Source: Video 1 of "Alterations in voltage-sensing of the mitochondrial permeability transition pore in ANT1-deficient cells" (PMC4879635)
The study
The authors load cells with calcium or an oxidant and image their mitochondria to test whether the inner-membrane protein ANT1 (an ADP/ATP carrier) affects opening of the permeability transition pore at different energy states. They use human skin fibroblasts from a patient without ANT1, her heterozygous mother and healthy controls, and mouse C2C12 cells with Ant1 knocked down.

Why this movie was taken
By its place in the text it should be the control recording: a healthy-donor fibroblast with glucose, given the calcium ionophore calcimycin (2 µM) in calcium-containing, magnesium-free medium at 34 °C. The caption names no cell or treatment, so this is likely, not certain. White signal is mito-DsRed2, a red fluorescent protein targeted to mitochondria. Widefield epifluorescence, 60x; the methods describe z-series of 16 planes, 0.8 µm apart. Single panel, 164 frames. Frame interval, moment of drug addition and scale in this file are not given; experiments ran up to 4 h in calcimycin.

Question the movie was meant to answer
Does the form of the mitochondria change during calcimycin treatment, and if so when, how abruptly and where in the cell?

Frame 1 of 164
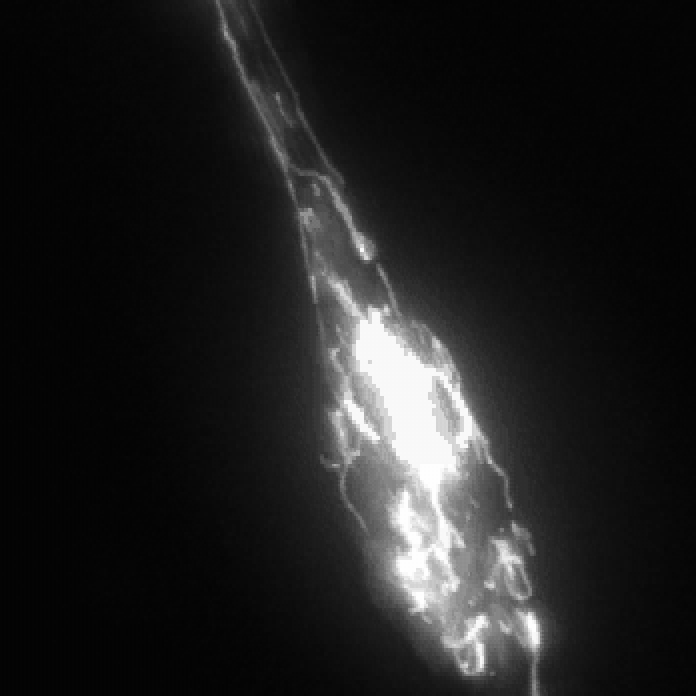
This fibroblast keeps its mitochondria as a network of tubules, spread along microtubules and shaped by the balance of fusion and fission. Mito-DsRed2 is imported into the matrix, so it outlines the organelles' form without directly reporting membrane potential, calcium or pore opening. Normally the respiratory chain maintains a voltage across the inner membrane, which drives ATP synthesis and calcium uptake, while ANT exchanges matrix ATP for cytosolic ADP. Calcimycin carries calcium across membranes, and the mitochondria should take much of it up. In other work, matrix overload opens the permeability transition pore, collapsing the voltage and letting water in so the matrix swells. The experiment asks whether and when that stress reshapes the network, and whether ANT1 matters.

At this point the network is still largely tubular. Long, thin mitochondria run along the cell's tapering process, and curved threads and loops occupy the periphery of the wider cell body, so general swelling or fragmentation has not occurred. One tubule in the process ends in a bulb, and some short pieces lie at the opposite end, variation that an unstressed cell can also show. Mitochondria crowd the cell centre, probably beside the nucleus, but saturation hides their individual shapes there. Whether calcimycin is already present is unknown.

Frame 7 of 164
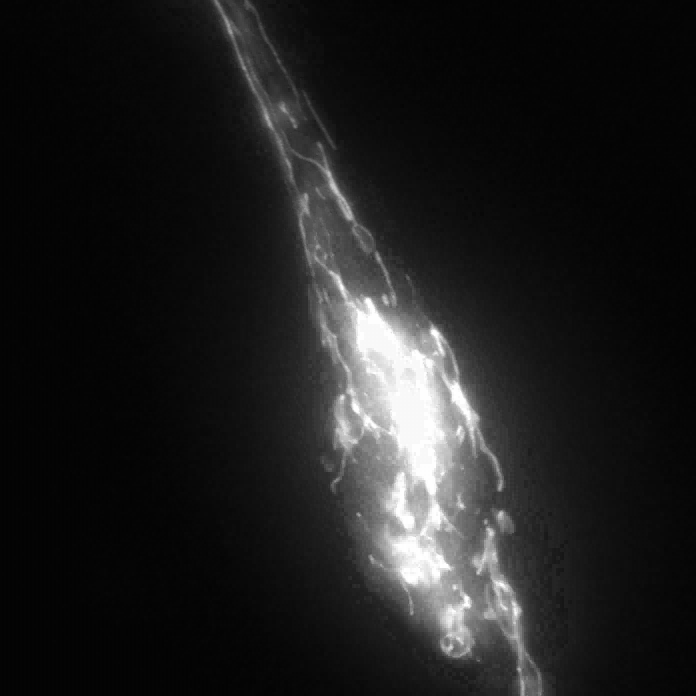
The fibroblast is still remodelling its mitochondria piece by piece, with no cell-wide collapse. In the process, the long thread along one edge is whole through frame 6 and broken at frame 7, leaving new free ends and a straight piece beside it. A break within one frame is probably fission, which unstressed cells also use. Near the end opposite the process, a looped mitochondrion opens into a hook, then straightens and meets its neighbour, forming what looks like a continuous strand. Motor transport, possibly with fusion, would explain this, though contact cannot prove that the matrices joined. On the opposite flank of the body, a long thread loses its outer stretch around frame 4 and a short piece remains in line beyond the new tip, so fission is likelier there than simple retraction.

The bulb noted earlier in the process now resolves as a small ring with a dim centre, so it was more likely a curled tubule than a swollen matrix, although local swelling is not excluded. Another ring persists at the far end. Such scattered changes fit ordinary dynamics or mild early stress, and give no sign of widespread pore-driven swelling. The crowded centre remains too bright to judge.

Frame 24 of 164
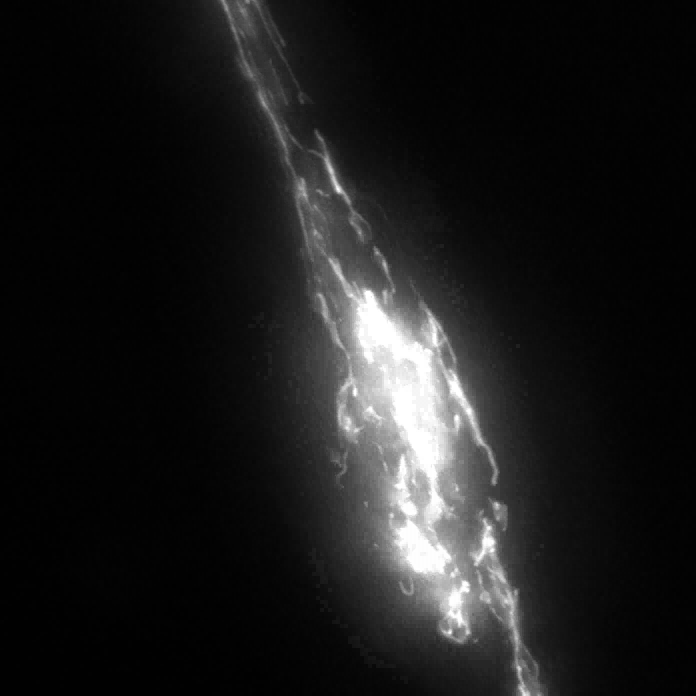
The fibroblast is drawing in or losing some thin peripheral mitochondria, while most of its network stays tubular and the cell itself slowly narrows. Beside the dense cluster toward the end opposite the process, a free thread curls into a hook between frames 7 and 13, then barely changes. Its neighbour shortens to a stub and is no longer distinct by frame 24. In the process, the thread broken at frame 7 withdraws toward the process tip, and two strands close into one bright rod. The loop beyond them narrows but keeps a dim centre, so folding explains it better than swelling.

Curling suggests that a tubule has lost tension or its motor attachment to a microtubule. In other cells, raised cytosolic calcium stops mitochondrial motors through Miro, which would fit the hook's later stillness, but normal dynamics could also explain it. Mitochondria on opposite flanks of the body approach each other by about 5% from frame 7 to 24 while the cell's length hardly changes, probably as the cell contracts or loosens its side adhesions. The long flank tubule persists, so there is still no abrupt, cell-wide conversion to swollen spheres. Haze around the body changes in steps with compression refreshes and cannot be read as DsRed2 release.

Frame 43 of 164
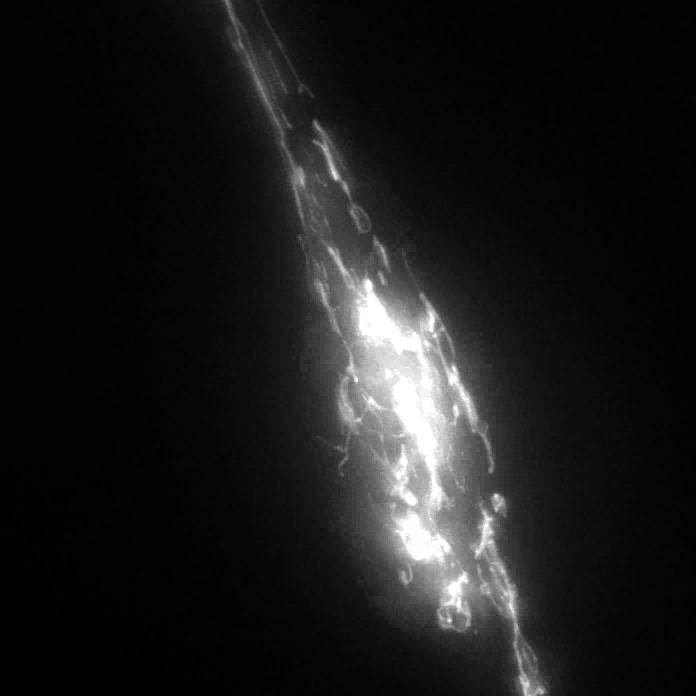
The fibroblast keeps most of its mitochondria tubular, but a curved tubule that crosses the process is cut. It is continuous at frame 33 and two separate free ends at frame 34, which swing apart. So quick a break in one tubule is probably fission under tension, and also happens in unstressed cells. Farther along the process, the narrow loop of frame 24 opens into a clear ring with a dim centre, which supports a folded tubule because a swollen matrix should stay filled with DsRed2. At the opposite end, the rings show two hollow lobes, and the nearby hook bends slightly further inward by frame 43. Curling could reflect lost tension or microtubule attachment, perhaps under calcium stress, but rings also occur in unstressed cells.

The long flank tubule survives, and the cell body narrows by another 2–3%, more slowly than before. Fine branching threads between the centre and the opposite flank become distinct by frame 43, but the haze over them falls in steps that follow compression, so this is not evidence of new growth. These mitochondria still show no abrupt, widespread swelling, although this does not exclude brief pore openings or a voltage change.

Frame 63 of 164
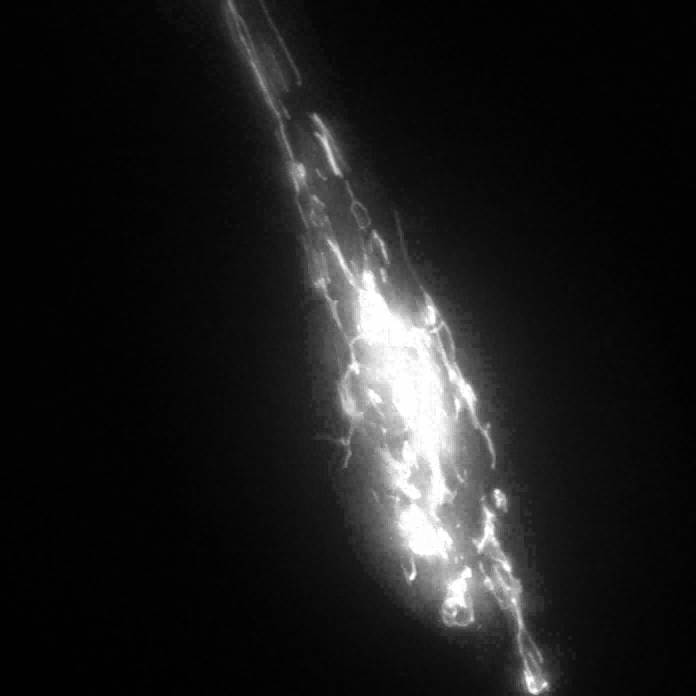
The fibroblast is still moving and reshaping individual mitochondria, so its transport machinery has not stopped altogether. On the same flank as the long thread, a fine tubule that reached only a short way toward the process at frame 43 lengthens step by step along that edge until about frame 56, then stays there. Motor-driven pulling along a microtubule is likely, because the tip advances gradually, though part of it may have come into focus. The hook beside the dense cluster also uncurls, gradually opening into a J. That weakens the earlier idea that calcium had arrested it through Miro.

Other mitochondria keep their form: the process ring stays hollow and the flank tubules stay thin. At the far end, the two-lobed ring draws into a more compact ring, and the cell body narrows by only another 1–2%. From frame 61 to 63 the process and the centre brighten together, by nearly a fifth in the process, while thin threads stay sharp. A change in illumination or display explains that glare better than thickening, defocus or swelling, although it hides the fine threads near the centre.

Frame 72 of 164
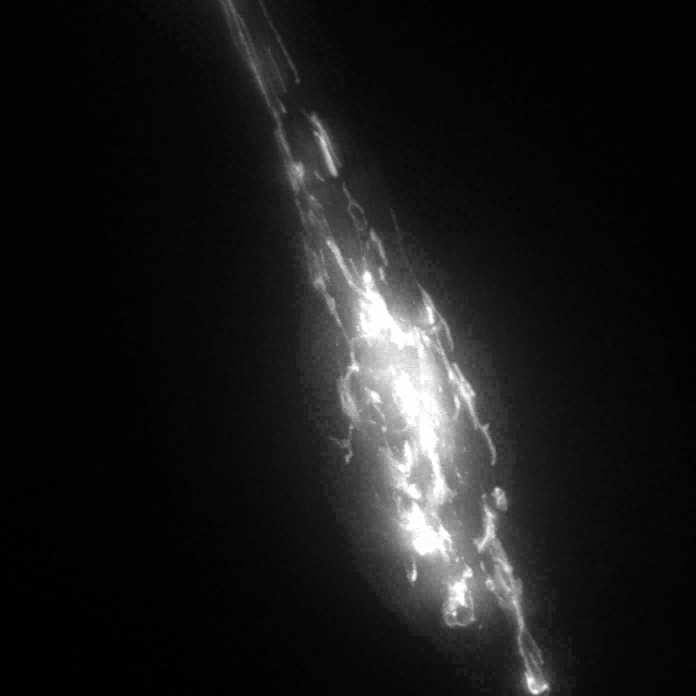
The fibroblast keeps its mitochondria in their tubular or looped forms, with only small local adjustments and still no abrupt conversion to swollen spheres. On the flank facing away from the long thread, a branched tubule draws in the thin outer part of its side arm between frames 66 and 72, leaving an arm about a third shorter with a thicker base. Retraction of a free tip that has lost its motor pull is probable, though tilting out of focus would look similar. The long thread on the opposite flank hardly moves, and the ring in the process narrows slightly but stays hollow.

The brightness that rose by frame 63 falls back gradually, in the process as well as the centre, and short rods and threads separate within the cell body. The earlier brightening therefore was not the start of a lasting swelling; a reversible change in illumination or display explains it best. Elongated mitochondria are now visible at the edges of the crowded centre, so sparing is not limited to the periphery, although the brightest clusters remain unreadable.

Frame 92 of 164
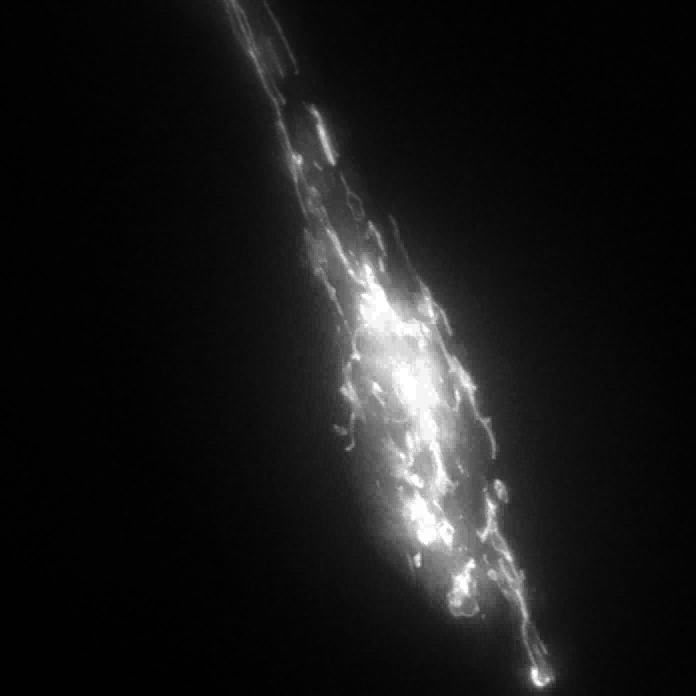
The fibroblast now shortens and folds a few mitochondria along the edges of its cell body, gradually and one at a time, while most of the visible network stays thread-like. Beside the dense cluster, the J-shaped hook folds into two short parallel limbs, one bright and one faint, from about frame 82. On the flank facing away from the long thread, an elongated loop becomes shorter and knobby by frames 89–92, and the nearby side arm broadens into a short web that is still beside its tubule at frame 92. In the process, a pair of parallel rods closes into one bright rod, by alignment or fusion.

Lost microtubule tension, curling or, for the knobby loop, local matrix swelling could produce these compact forms. They may be early calcium stress, but a synchronous pore-driven transition should convert neighbours together, and the long flank tubule and hollow process ring remain. Mitochondria on opposite flanks of the body also approach by about 3% while its length stays the same, so the cell is still slowly contracting or loosening at its sides. The glow beside the hook shrinks in one step with compression and does not show this.

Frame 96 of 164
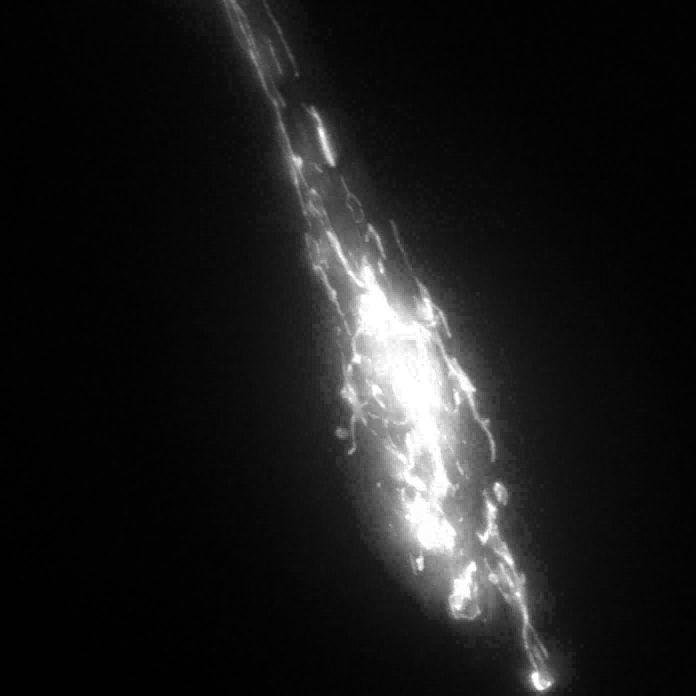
The fibroblast rounds up one more small piece of its network while the surrounding mitochondria keep their shape. On the flank facing away from the long thread, the side arm with the thickened tip becomes a small rounded body by frame 93 and stays that way, with no clear link to the neighbouring tubule by frame 96. Fission followed by rounding of the fragment is possible, as is curling or local matrix swelling; a faint connection could also be lost in the glow. The tubule beside it remains thin and hooked at its end, so this is still a local change.

The long flank tubule and the hollow ring in the process hold their form, and the folded former hook changes little. Mito-DsRed2 looks nearly a fifth brighter by frame 96, in the process as well as the centre, while threads stay sharp, much as in the earlier reversible rise. Illumination or display is therefore likelier than new import or swelling. Fine threads near the centre show up without thickening, which argues against a widespread permeability transition there, although the saturated core remains unreadable.

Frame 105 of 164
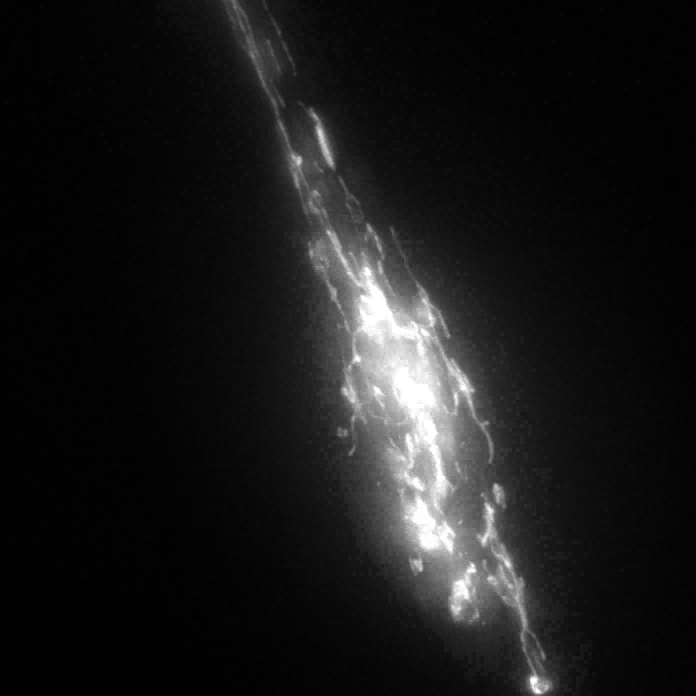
The fibroblast holds its network in form, and the small mitochondria that had rounded up now look curled more than swollen. The body left by the side arm, on the flank facing away from the long thread, resolves as a small ring with a dim centre by frame 105, and the two limbs of the former hook stay short and parallel, as a folded tubule would. A swollen matrix should stay filled with DsRed2, so local swelling is less likely for both, although their small size keeps it open. In other cells, calcium or loss of membrane voltage can drive tubules into rings, so these could still be a mild stress response.

The long flank tubule keeps its side spur and thin tip, and the process ring stays hollow. The cell body narrows by about another 2%; since frame 7 its flanks have come roughly 15% closer with little change in length, a slow contraction that the mitochondria ride passively. Signal falls across the cell by frame 105, back to its level before the rise at frames 94–98, so it is not bleaching, and elongated strands within the formerly saturated lower cluster become visible. There is still no sign of synchronous, pore-driven swelling, though brief openings remain possible.

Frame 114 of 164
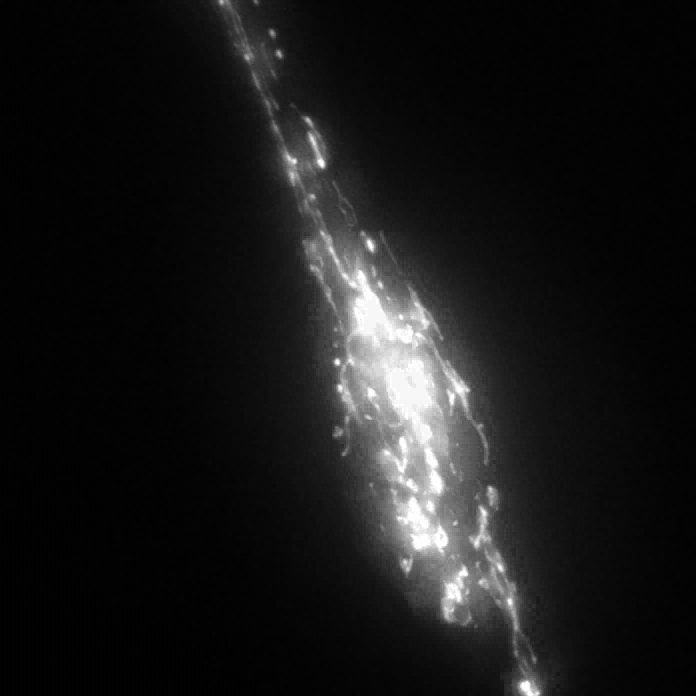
The fibroblast now begins an abrupt change of mitochondrial form: threads at several separate sites turn into rows of filled, bright beads. The network is still tubular at frames 111–112, and the first beads appear in the process and along the flank facing away from the long thread at frame 113. By frame 114 beads are also present at the process base, the opposite upper flank and below the centre, but they make up only about a quarter of the increase to come and most threads persist. A thin thread in the process is replaced by separate dots, a tubule where the process joins the body becomes a compact bead with smaller ones in line, and a strand below the centre breaks into knobs.

Such near-synchrony at distant sites suggests a shared trigger, probably calcium overload opening the permeability transition pore so that matrices swell and round. Calcium-driven fission or pearling of tubules could look alike, and retained DsRed2 cannot distinguish them or report voltage. The response is uneven: the long flank tubule, most process threads and several loops are unchanged. Mitochondria therefore seem to differ in threshold, unlike the slow curling seen earlier.

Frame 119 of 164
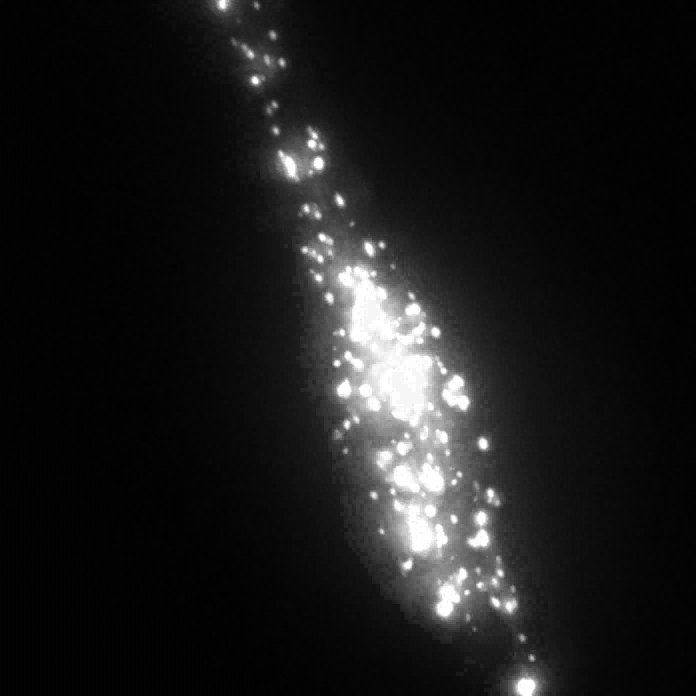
The fibroblast now completes the conversion: almost every resolvable mitochondrion becomes a filled sphere or short bead, about half of them by frame 116 and nearly all by 118–119. Individual tubules switch within one or two frames, but not all together. The long flank tubule, spared at frame 114, loses its outer stretch to a bead by frame 115, and its branched base gathers into a cluster of spheres by frame 117. Most process threads bead by frame 116 and the opposite flank by 117. A thin loop near the process base is intact at 118 and by 119 is one large oval and one small bead, and the strands running off the far end are also among the last.

This staggered, all-or-none pattern, without a clear wave, fits a shared calcium load pushing each mitochondrion past its own threshold, probably opening the permeability transition pore. The beads are about twice as wide as the parent threads, but that loop kept about the same total DsRed2 signal as it gathered into beads, so drawing up a long thread can give this width without swelling. In other fibroblasts, raised calcium also fragments mitochondria by a Miro1-dependent shape change (PMC6798875). DsRed2 remains concentrated in the beads, so most matrices have not emptied.

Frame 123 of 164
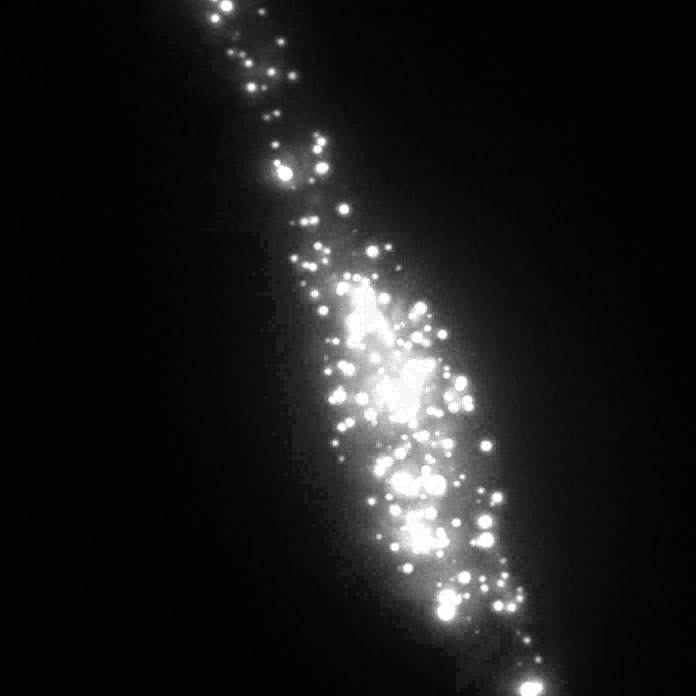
The fibroblast finishes rounding its mitochondria and only then begins to widen. Beads that were oval at frame 119, stretched along the cell's long axis like their parent threads, become nearly circular by frame 123, and the bright elongated body in the process becomes a compact sphere. The isolated beads do not measurably grow meanwhile, so this is a relaxation of shape and not visible further swelling. Release of tension along microtubules would explain it, although drift during the z-series may account for part, because the ovals shared one tilt.

The width holds steady from frame 119 to 121. Between 121 and 123, beads on opposite sides then move apart by about 8% in the cell body and by roughly a fifth in the process, while the cell's length hardly changes. Because the widening follows the conversion, falling ATP could be its cause, by relaxing the slow contraction seen earlier, weakening the cytoskeleton or letting the cell take up water. The tight flank cluster separates into distinct spheres, and the saturated centre partly opens to show rounded bodies there too. No visible mitochondrion returns to a tubule, and the spheres remain filled with DsRed2, so there is no sign of wholesale matrix rupture.

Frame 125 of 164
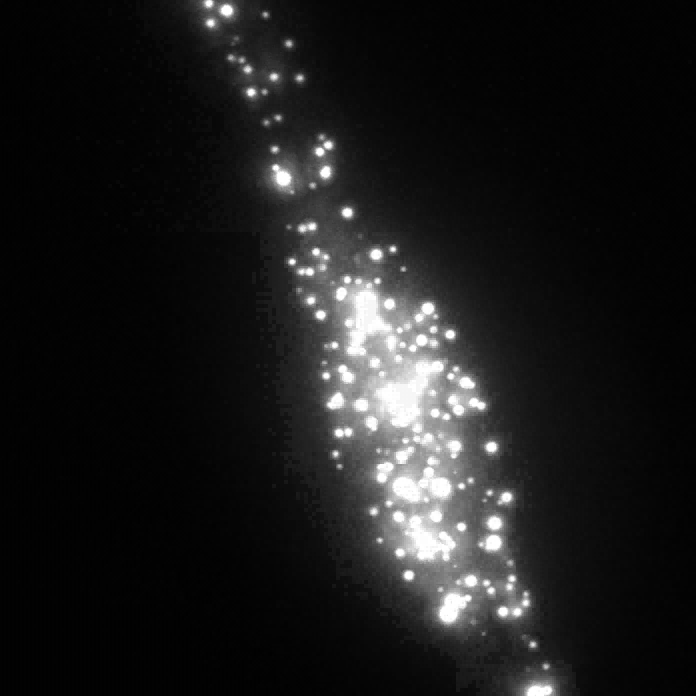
The fibroblast's mitochondria have finished rounding and are now carried apart as the cell widens, most strongly in its process. From frame 123 to 125, spheres on the two flanks separate across the cell's long axis by about 15% in the process, 6–8% along the cell body and only about 3% near the opposite end, while the distance between its two ends hardly changes. Most of this happens by frame 124, so the movement is already slowing. A focus or magnification change should expand both directions, so the widening is probably real. Neighbouring spheres mostly keep their order, which suggests passive displacement rather than motor transport.

If pores have opened, oxidative ATP production would stop and mitochondria would consume ATP; failing ion pumps could then let the cell take up water, or a contracted cortex could relax and return the cell toward its earlier width. Calcium-driven breakdown of the cytoskeleton or loss of adhesion is also possible, and the plasma membrane is not labelled. The spheres themselves stay filled and similar in size, with no return to tubules and no clear matrix rupture. More rounded bodies separate at the edges of the bright centre.

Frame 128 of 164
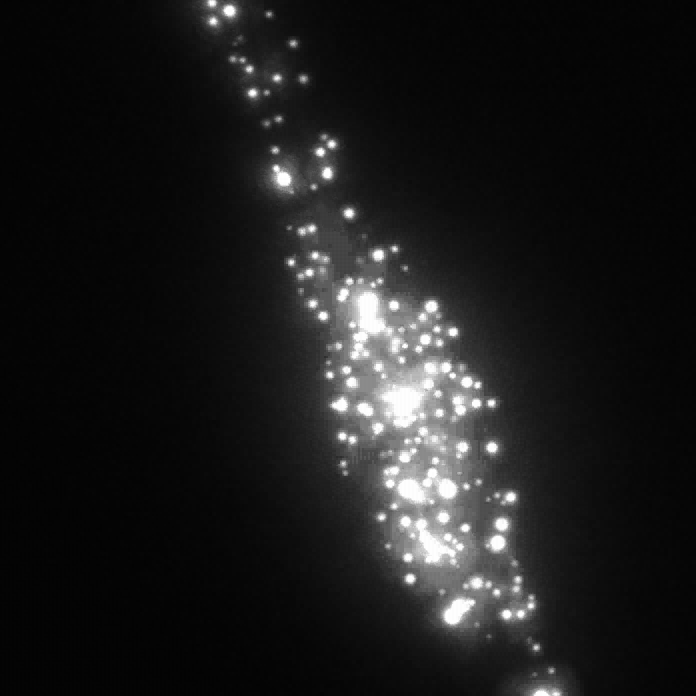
The fibroblast keeps its mitochondria as filled, separate spheres, and their outward spread is slowing and becoming uneven. From frame 125 to 128, spheres on opposite flanks of the middle cell body still move slightly apart. Farther from the process, the distance across stays the same or shrinks a little. The process widens by only a few percent. Uniform cell swelling, one option in the last note, is therefore a less complete explanation; relaxation of the cortex with uneven loss of adhesion or cytoskeletal support would fit better.

At the edges of the crowded centre, more rounded mitochondria become distinct, which suggests the conversion extends inward, although the brightest core stays unreadable. The haze beside the body changes abruptly at frame 127 with a compression refresh, so it does not show DsRed2 being lost. No sphere visibly empties, bursts or returns to a tubule, so the rounded state is stable over this interval.

